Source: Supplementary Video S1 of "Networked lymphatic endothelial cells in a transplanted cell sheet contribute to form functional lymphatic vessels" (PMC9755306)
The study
The authors co-culture human lymphatic endothelial cells with human adipose-derived stem cells, harvest them as cell sheets and transplant them into immunodeficient (nude) rats. In one model, a 1.5 × 1.5 mm piece of femoral muscle with its lymphatic vessels is cut out and a three-layered sheet is placed on the defect.

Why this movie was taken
It is the paper's only video and its caption gives no description. It most likely belongs to the tracer test of lymphatic function, in which fluorescent hyaluronic acid (green, emission 515–525 nm) is injected into the femoral muscle and followed live under a fluorescence stereomicroscope. Transplanted cells carry mScarlet-I (red), but the supplied frames show only green. Unsure: whether this is an intact, resected or transplanted animal (transplants were viewed at 1 week). The dark winding lines are not identified by the paper. Single panel; the field differs between first and last frames. No clock or scale bar; frame interval not stated.

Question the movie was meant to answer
Where does the green tracer signal appear in the tissue, and does it change over time?

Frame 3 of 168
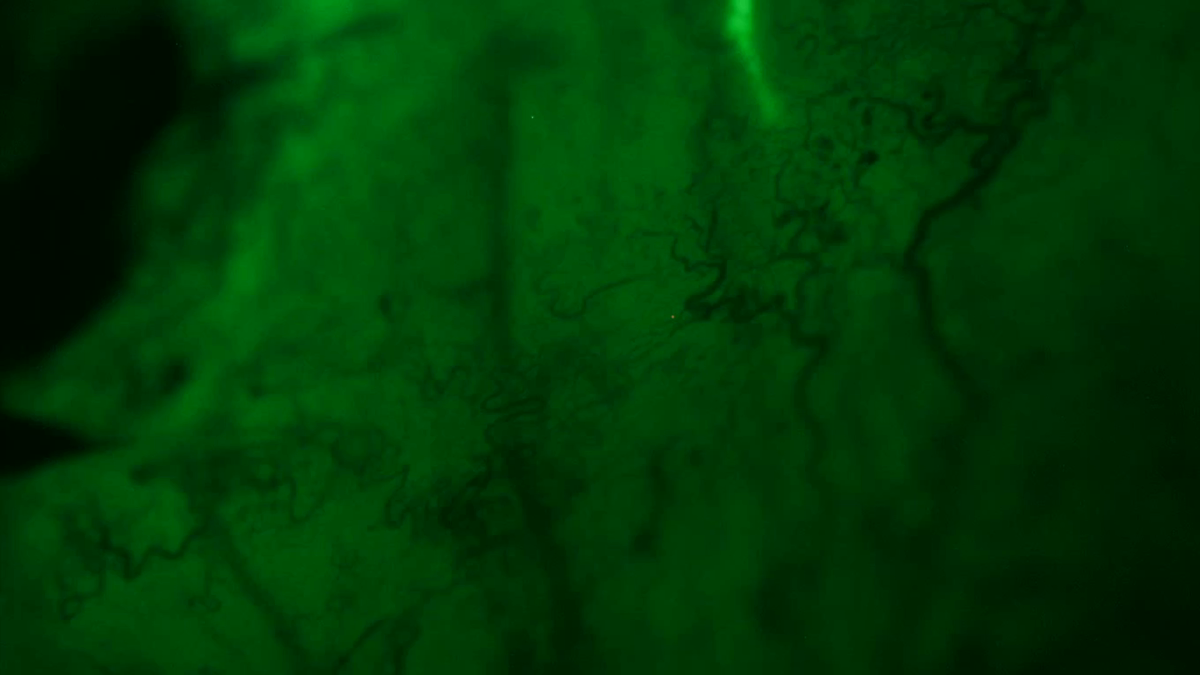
Thigh muscle stays in fluid balance because its blood capillaries leak water and protein into the matrix between the fibres, and lymphatic vessels carry the surplus away. Initial lymphatics take in fluid and large molecules through flap-like junctions between endothelial cells; collecting vessels then move lymph along by contraction, muscle movement and valves. Hyaluronic acid, a large matrix sugar polymer, is normally cleared largely by this route, so the injected fluorescent form tests whether tissue fluid can reach a draining vessel. In the study, cutting out muscle breaks that path, and the transplanted sheet is meant to help restore it; which condition this animal represents is unknown.

At this point the strongest signal is confined to one narrow, tapering streak that ends abruptly within the tissue. It could be tracer entering a lymphatic, but tracer lying along a fascial cleft, or on the injection needle, would look similar from one frame. The surrounding tissue glows weakly and diffusely, which may be autofluorescence as much as spread tracer. The dark, branching, tortuous lines are probably blood vessels, whose haemoglobin absorbs the light; they show no sign of tracer filling. No connected, tracer-filled lymphatic network is evident yet.

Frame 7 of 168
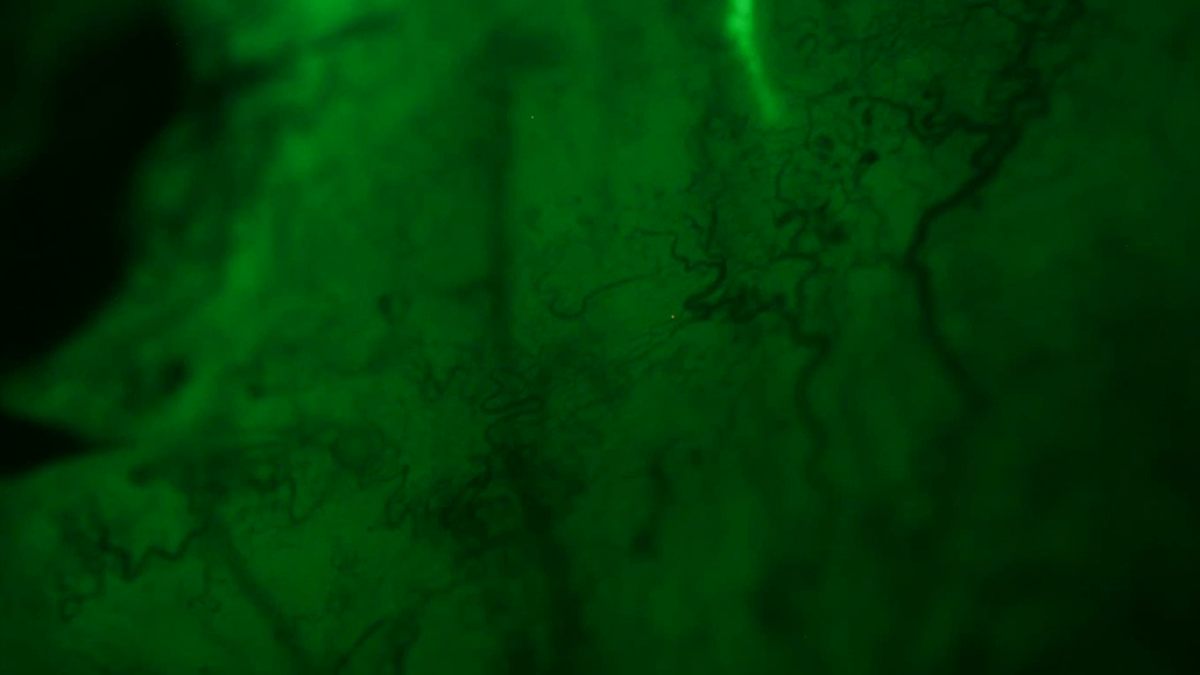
The tissue is not visibly moving tracer over these few frames. The bright streak keeps the same length, width and blunt end, no new branch lights up beyond it, and the muscle around it glows no more strongly than before. Hyaluronic acid is a large, coiled polymer that diffuses slowly through matrix, so a sharp, stable edge suggests the tracer is held within a boundary, such as a vessel wall or a fascial plane, or simply that too little time has passed for it to spread; the frame interval is unknown.

The still tip does not rule out a lymphatic. Collecting vessels push lymph in intermittent pulses, and a pause between pulses would look like this, but no narrowing or widening of the streak is seen that would indicate pumping. The presumed blood vessels stay dark and keep their course, so nothing here suggests that tracer is entering them.

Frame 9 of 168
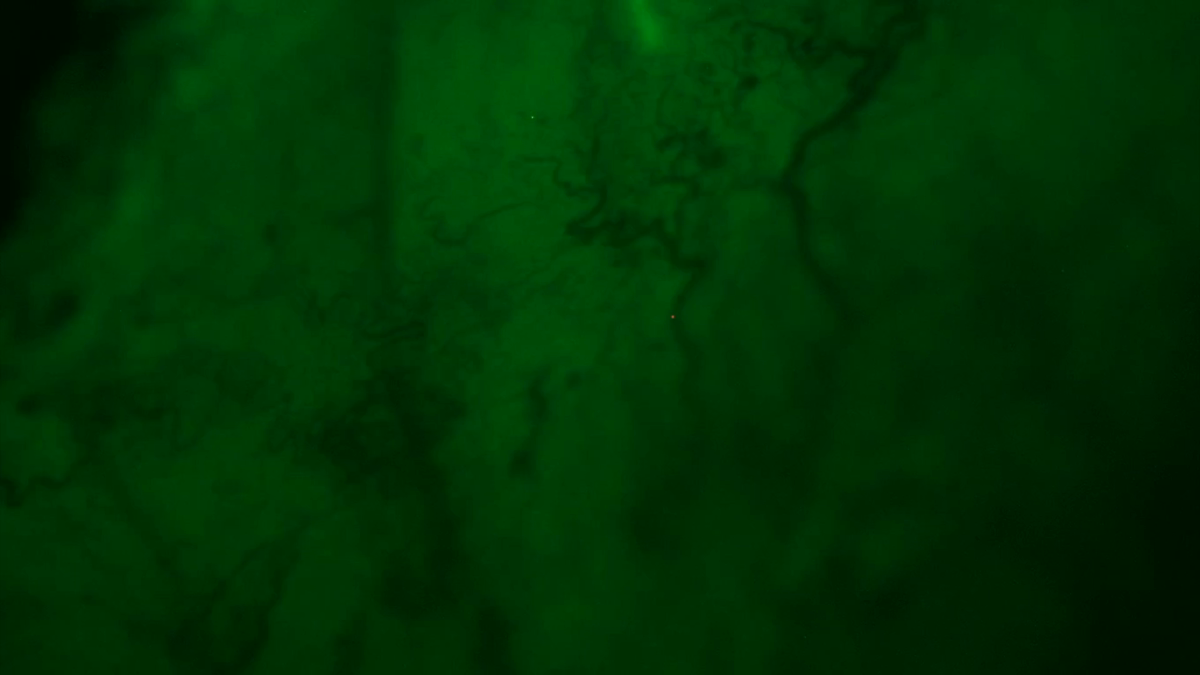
The muscle shows no detectable movement of tracer along its drainage path here. The streak's blunt tip keeps its position relative to the fork of the neighbouring dark vessel, even though the whole field jumps between the last two frames. Vessels, muscle and streak all shift together by the same amount, so the view or the animal was moved; a local muscle twitch would have stretched or bent the vessels relative to one another.

Because the streak travels with the tissue, it is probably lodged in or on it, which makes a needle held independently less likely, though not one fixed in the muscle. A lymphatic and a fascial cleft both remain possible.

The streak and surrounding muscle dim together as the view loses focus, so this is not evidence that tracer was cleared. The tissue newly brought into view contains no bright, tracer-filled channel, only faint diffuse glow.

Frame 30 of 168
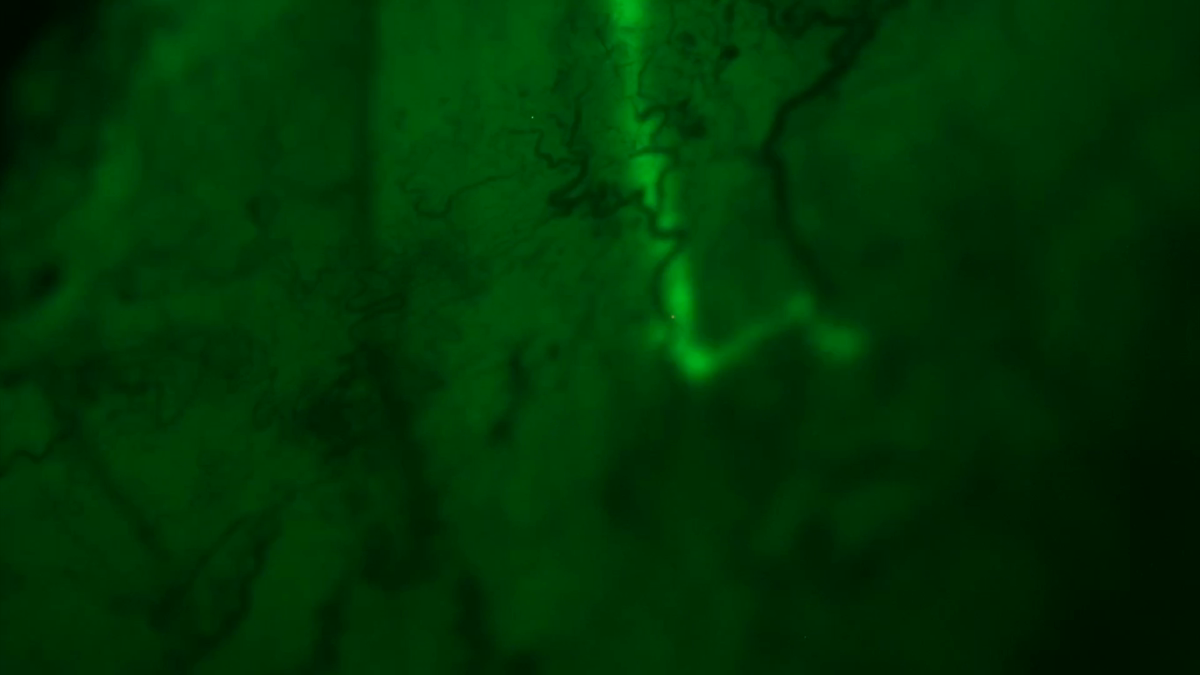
Tracer now runs quickly through a narrow channel in the muscle, so this tissue does have an open path for it. The front first passes the tangle of dark vessels, next lights separate patches further along, then turns sharply and runs sideways to a rounded end near the larger dark vessel. Such a long, confined advance in few frames fits bulk flow; diffusion of a large polymer would spread as a halo. The earlier stillness was therefore a wait for flow, and a fixed needle cannot explain the new path.

The beaded, bending course suggests a lymphatic, with swellings possibly marking segments between valves, though overlying dark vessels account for some gaps. A branching tissue cleft is less likely but not excluded. The presumed blood vessels stay dark where they cross the tracer, so it runs beside or beneath them, as collecting lymphatics often do. No wall contraction is visible; injection pressure probably contributes to the drive.

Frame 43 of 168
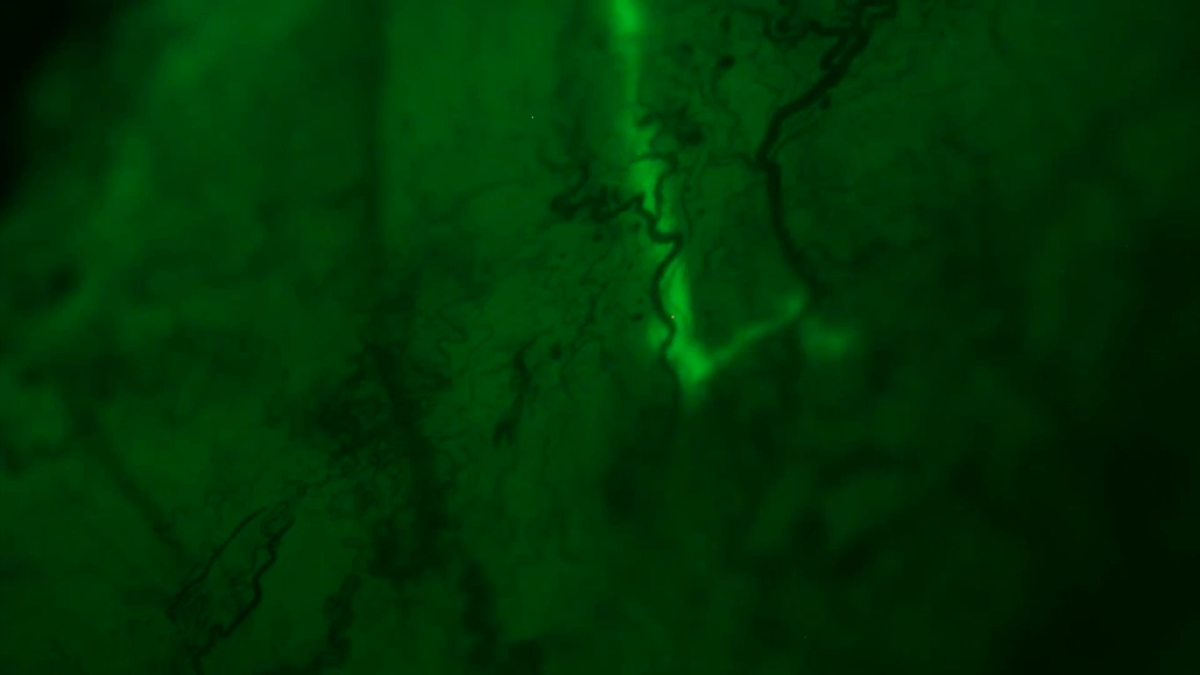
The tracer-filled path has stopped advancing. Its sharp turn, sideways limb and end patch beyond the larger dark vessel keep their places, and no further branch fills. Inflow has probably slackened or met resistance, such as a closed valve or a blind end, but a slow frame-to-frame drift would also be missed without a known interval. The muscle alongside gains no spreading halo, so the tracer is still held within a boundary rather than seeping visibly into the matrix.

In the last frame the upper channel looks thinner and the end patch fainter, but this coincides with a refocus that sharpens the dark vessels, so it is not evidence of contraction or clearance. The sharper view shows a winding vessel lying across the tracer, and the end patch stays soft, so the path probably dips deeper there. It also weakens my earlier reading of the beads as valve segments: much of the beading is vessel shadow. A lymphatic remains likely but unproven.

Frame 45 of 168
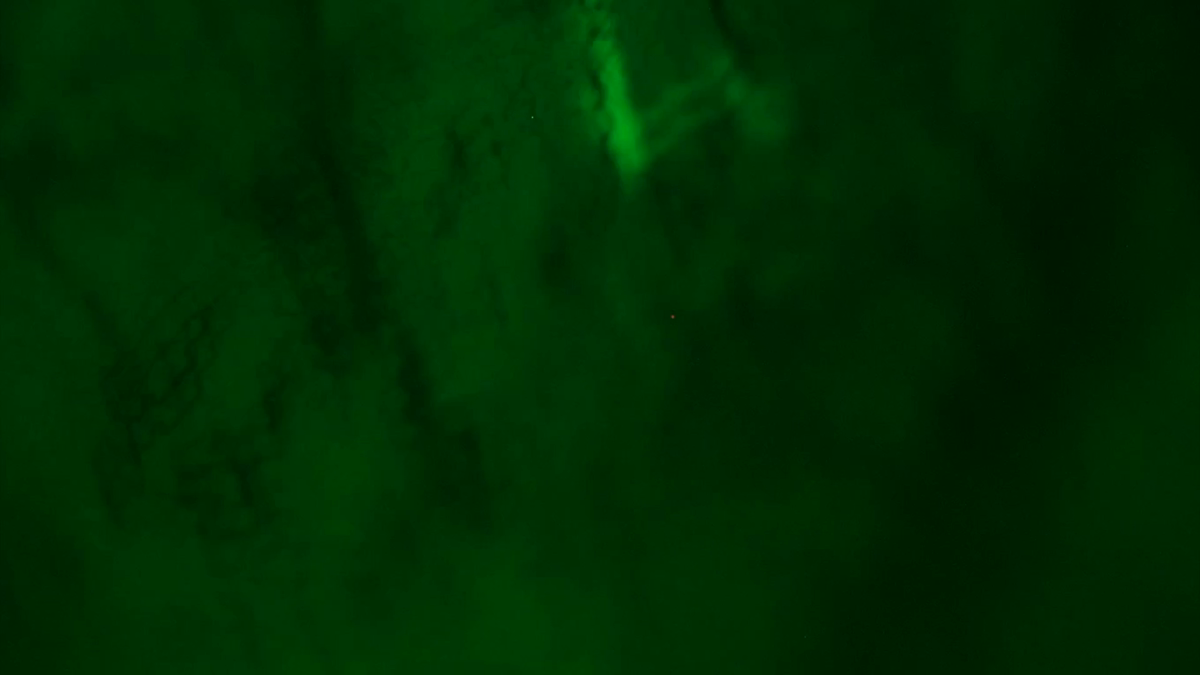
The tracer-filled path shows no detectable advance, and no part of it empties. The straight channel, the bend and the sideways limb reaching the larger dark vessel shift with the muscle as the view moves, keeping their arrangement. The newly exposed muscle past the bend holds no bright channel, only a very faint tail continuing straight on from the corner. So most tracer that got this far turned sideways, and little, if any, has gone straight ahead; the tail could be a shallowly filled or deeper continuation, or just blurred light from the corner.

The sideways limb now looks like two parallel strands, but it was single one frame earlier, and movement along the main channel would double a crosswise structure while sparing the channel itself. It is therefore not evidence of a second lymphatic branch opening, and the accompanying dimming is not evidence of clearance.

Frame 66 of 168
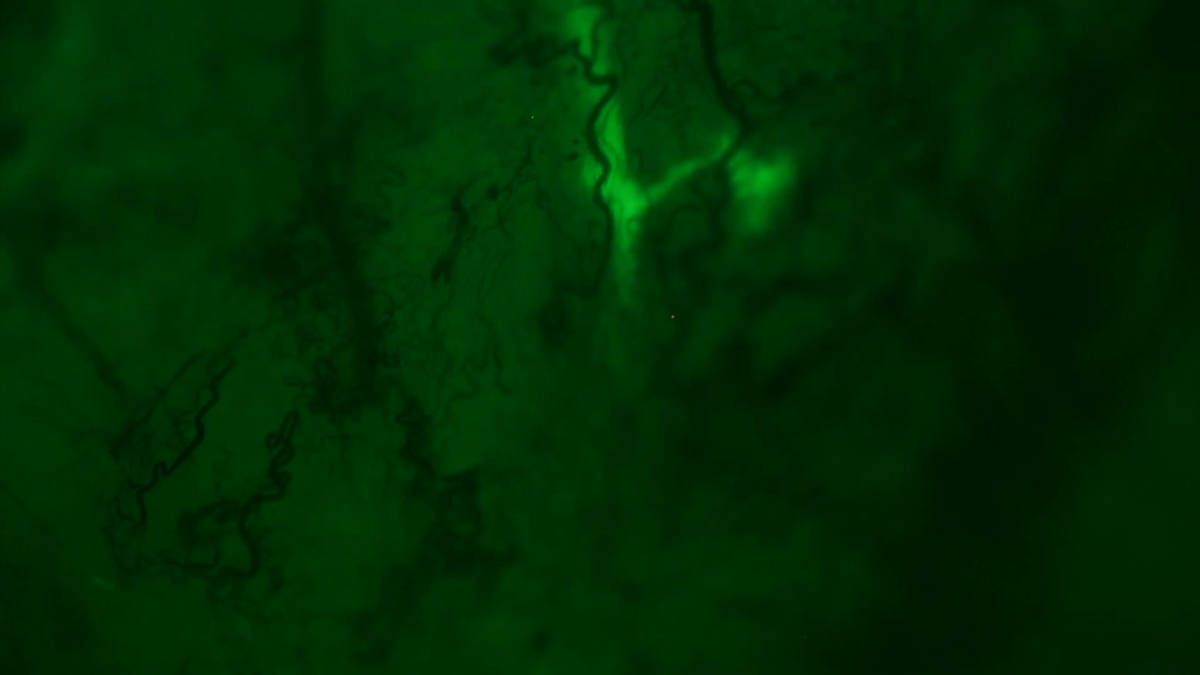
Tracer moves forward again in a second surge, now along both paths leaving the bend. The faint tail straight ahead lengthens into a clear tapering limb, and the patch beyond the larger dark vessel brightens and widens. Most of the gain comes quickly, then both fronts nearly stop. Refocusing adds contrast, but an earlier view with the vessels also distinct had a short tail and dim patch, so it cannot explain the whole gain. The bend is therefore a fork, correcting my view that little tracer goes straight on, and the patch is not a sealed blind end.

Advance, pause and advance suggest flow in pushes, from renewed injection pressure, limb movement or lymphatic pumping; no wall contraction is seen to favour pumping. The patch's broad, streaky fan and the tail's fading edge look less like a walled tube, so tracer may be entering spaces between muscle bundles, which weakens the pure lymphatic reading. The sideways limb is single again, confirming that its doubling was motion. The presumed blood vessels stay dark.

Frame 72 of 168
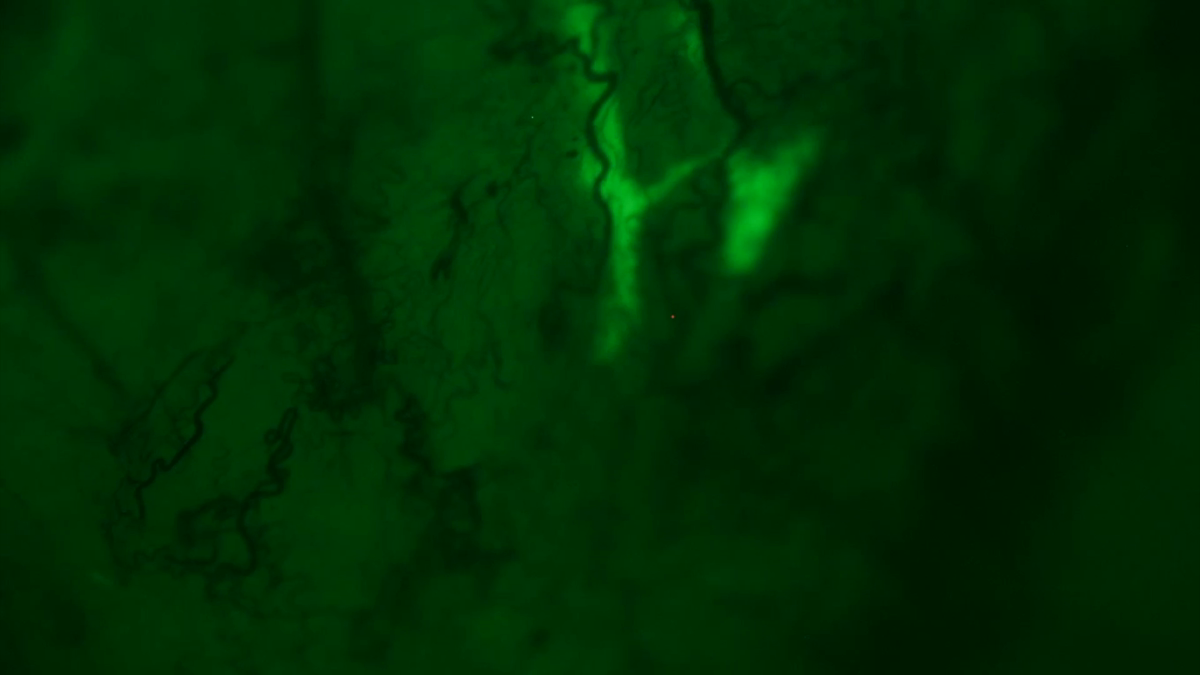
Tracer advances in a third push, again at both ends of the path. The straight-ahead limb lengthens and bends slightly at its faint tip, while the patch beyond the larger dark vessel brightens and grows both ways into a long, slanted wedge. Nearly all of this appears in one frame step, then stops; a sudden pulse or an omitted stretch of recording would look alike. The dark vessels are similarly sharp before and after, so refocusing cannot explain the gain.

A new streak also lights up further upstream, beside the larger dark vessel. The sideways limb keeps its brightness along most of its length and darkens only at its end against that vessel. The limb is therefore still filled, but its link to the wedge has weakened to view, and the wedge may also be fed by a second route along that vessel, so I was too quick to treat the limb as its only supply.

The wedge's straight flank and broad body suggest tracer filling a space between muscle bundles or fascial layers, though a blurred, deeper lymphatic remains possible. No wall contraction is visible.

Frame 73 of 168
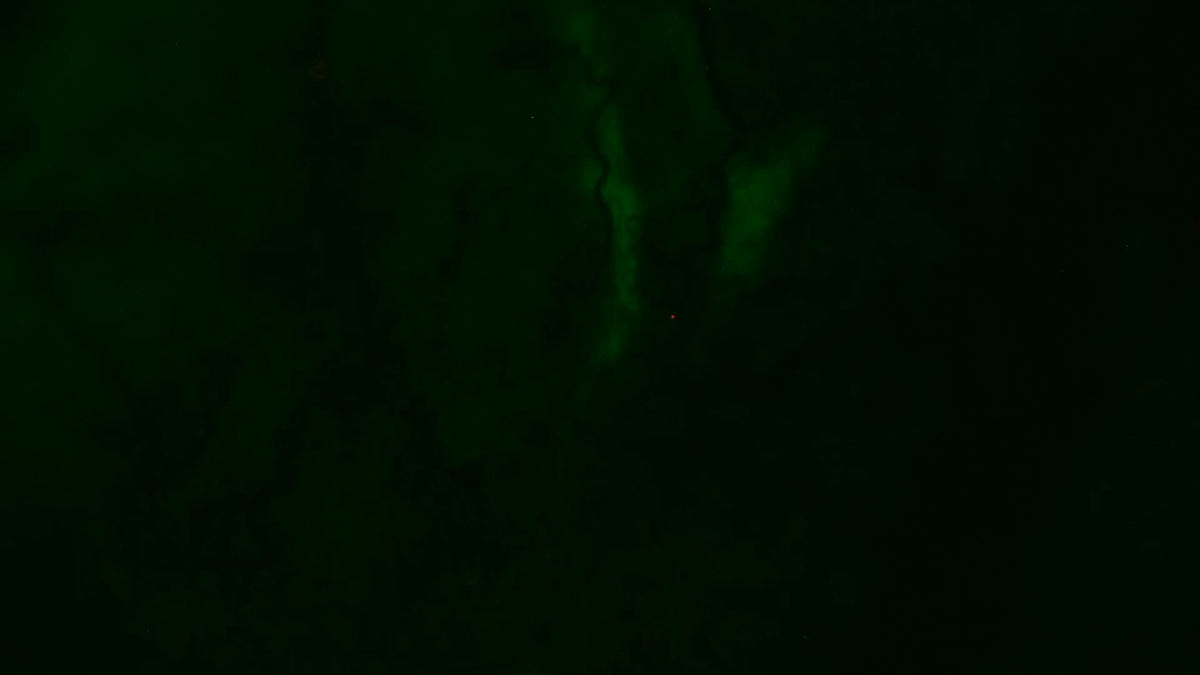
The sideways limb has lost tracer, while the main channel, straight-ahead limb and wedge still hold theirs. The whole field, muscle autofluorescence included, darkens together to about a quarter at this step, so the excitation light or exposure dropped and that common fall is not clearance. Against it, the sideways limb falls much further: one frame earlier it stood nearly as far above the muscle as the straight limb did, and now it has only about a quarter of the straight limb's excess. Its contents may have moved into the wedge or back to the fork.

The straight limb's far end changes the other way. It was clearly dimmer than the upper part of that limb one frame earlier and is now equally bright, so tracer has moved along it toward the tip. A trace beyond the tip hints at a further slight advance, but is faint. Both changes fall within one dark step, so flow during an omitted stretch of recording is possible.

The wedge persists without a clear link to the fork, so it is either storing tracer or being fed along the larger dark vessel, where the upstream streak remains. Nothing here decides between lymphatic and tissue cleft.

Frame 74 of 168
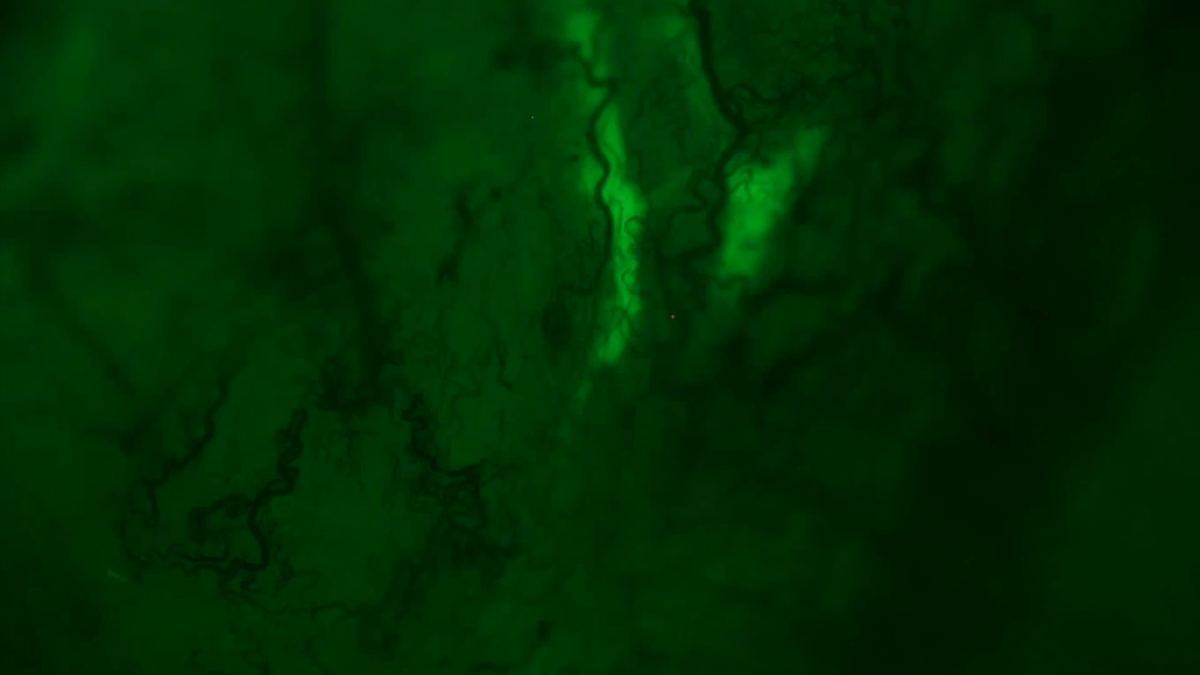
The tracer-filled path stays put across this step. Tracer and muscle autofluorescence brighten together, so the dark frame was a drop in light or exposure, not clearance. The straight limb, wedge and upstream streak keep their outlines, and the straight limb's far end stays as bright as its upper part, so the advance along it was real. The trace beyond its tip is now a distinct faint patch, in the same place as in the dark frame, so a little tracer probably did pass the tip, or lies deeper there.

A weak band still joins the fork to the larger dark vessel, with only about a third of the excess brightness it had before the dark frame. The sideways limb has therefore lost most of its tracer but has not emptied. What remains is strongest next to the fork.

Fine, looping dark vessels, probably small blood vessels, now show as shadows across both the main channel and the wedge. The tracer thus lies beneath this superficial bed and does not visibly fill it. That depth fits a deeper lymphatic or a space between muscle layers, and does not separate them.

